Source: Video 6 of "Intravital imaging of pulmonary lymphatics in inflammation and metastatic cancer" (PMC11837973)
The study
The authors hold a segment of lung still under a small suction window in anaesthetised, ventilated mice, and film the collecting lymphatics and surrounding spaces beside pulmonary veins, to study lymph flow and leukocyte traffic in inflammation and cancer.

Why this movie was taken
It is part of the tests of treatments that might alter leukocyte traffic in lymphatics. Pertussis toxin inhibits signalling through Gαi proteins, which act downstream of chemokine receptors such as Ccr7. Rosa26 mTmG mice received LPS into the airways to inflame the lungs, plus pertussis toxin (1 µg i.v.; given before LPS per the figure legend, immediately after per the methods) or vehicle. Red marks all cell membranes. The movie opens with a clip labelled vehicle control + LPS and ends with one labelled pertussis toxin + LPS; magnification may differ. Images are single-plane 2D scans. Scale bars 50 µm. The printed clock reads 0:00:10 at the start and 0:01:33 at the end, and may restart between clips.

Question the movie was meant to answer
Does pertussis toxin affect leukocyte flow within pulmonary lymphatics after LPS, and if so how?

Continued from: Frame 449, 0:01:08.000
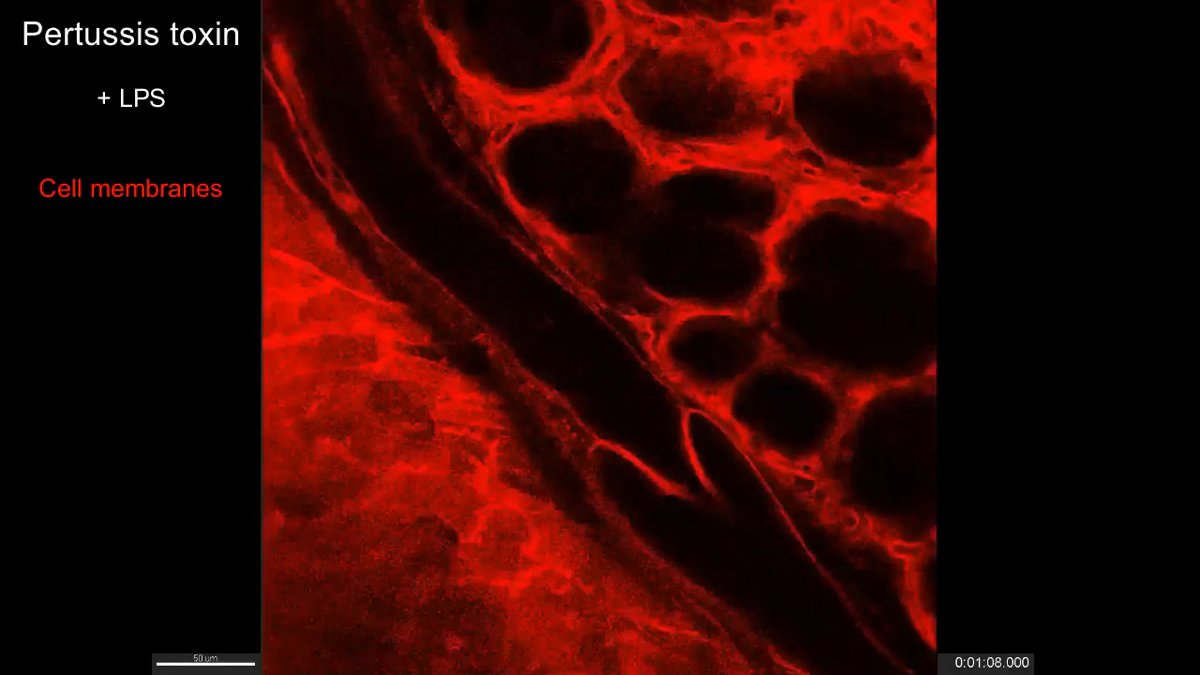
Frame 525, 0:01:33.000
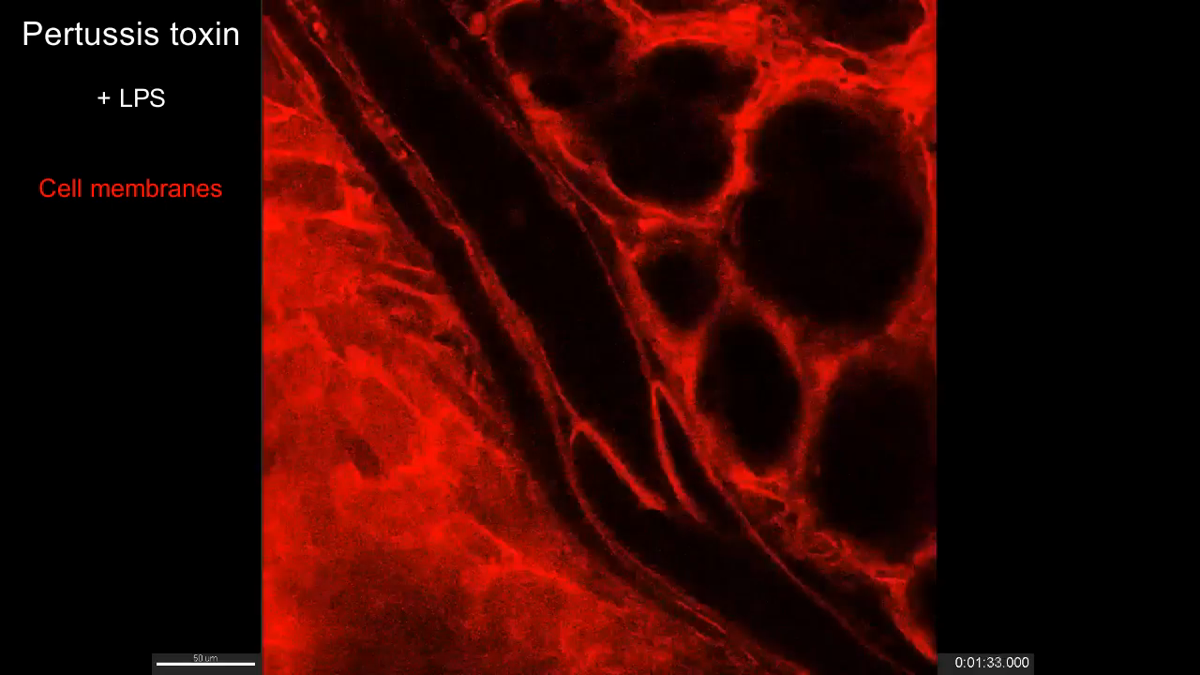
Pertussis toxin keeps this LPS-inflamed lymphatic essentially free of leukocytes to the end, about 80 seconds after the clip's first sampled moment by its clock. The one faint shadow upstream of the valve has kept roughly the same place relative to the valve and shifts with the surrounding tissue. It does not swing along the vessel as control leukocytes did, so it is probably attached to the wall or lies outside the plane, and is not cargo. Set against the control's dozen-plus cells, this supports a need for Gαi signalling before leukocytes join the lymph. Ccr7 is a strong candidate, but the toxin also blocks other Gαi-coupled receptors, including S1pr1, which is known to guide T cells into lymphatics elsewhere. One or two small rounded bodies lie in tissue bordering the vessel upstream, perhaps leukocytes that have not entered, but the membrane label cannot identify them.

The wall and both leaflets remain intact. The leaflet tips end roughly 15 µm apart, while neighbouring alveoli also stretch along the vessel, so scan distortion may exaggerate the gap. With no cells to trace, the clip shows scarce cargo, not slower lymph flow.

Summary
Lung collecting lymphatics carry leukocytes suspended in lymph past valves toward draining nodes. In the vehicle-treated, LPS-exposed mouse (clock 0:00:10–0:00:20), the vessel held over a dozen mostly rounded cells in each cycle sampled. Lymph swung them back and forth by up to roughly 50 µm about every 0.57 s, far too fast for crawling and much further than the leaflet moved, so the cells travel passively. The rate, near 106 per minute, fits the ventilator, and lung lymphatics lack a smooth muscle coat of their own (PMC10043242). Compared at matching points of the cycle, mid-lumen cells also advanced steadily, about 25–50 µm/s, passing the leaflet within a few seconds while new cells arrived. Cells beside the leaflet progressed little.

In the pertussis toxin-treated, LPS-exposed mouse (to 0:01:33 on its own clock), the lymphatic wall and both valve leaflets were intact, but the lumen showed at most one faint shadow that stayed near the same site. Surrounding tissue kept moving. Gαi blockade probably acted before cells joined the lymph, by reducing entry, recruitment to the lung, or both.

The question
Pertussis toxin was associated with near-complete loss of leukocytes from the lymphatic lumen after LPS. The movie answers partly: the difference in cargo is clear, its cause is not. The control clip shows many cells throughout; the toxin clip shows essentially none from start to end, so a brief gap is unlikely. The toxin clock advances exactly one second per image while tissue shapes repeat about every four images, much as in the control, so it may be sampling breaths sparsely or merely counting images. If it counts images at the control's rate, the clip lasted nearer 12 s; the lumen was still empty for many breaths. The result fits a need for Gαi signalling, possibly through Ccr7, and in infected lungs pertussis toxin reduces dendritic-cell delivery to draining nodes (PMC9216613). It does not show slower lymph, because no cells remain to trace. One vessel per treatment, in single planes and without cell-type markers, cannot establish how general the effect is or which receptor matters.

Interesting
Control leukocytes swing past a probable valve leaflet in both directions, yet still gain ground. In a companion movie from the same study labelled control, without an LPS label, leaflets open and close during ventilation and nearly stop when the ventilator is off; here the visible leaflet keeps its shape. The valve may tolerate brief reversal, perhaps because inflammation makes it leak, or its second leaflet may lie out of plane. Confidence is high for reversal, low for leakage. Fast volumetric imaging with tracer beads, with and without LPS, would test this.

In the toxin clip, a dark space roughly 10–20 µm wide separates the lymphatic from the vein-side tissue and holds few rounded cells. If it is interstitium, cells are not piling up at the wall, which favours reduced recruitment or retention farther away. Confidence is low; it could be unlabelled matrix or another channel. Labelled leukocytes, a lymphatic marker and tissue counts would distinguish these.

Some control cells linger beside the leaflet or travel touching, and one touching group kept its arrangement for about four seconds of swinging. Such contacts might matter for dendritic and T cells; confidence is low. Tracking labelled cells in three dimensions would show whether contacts last.

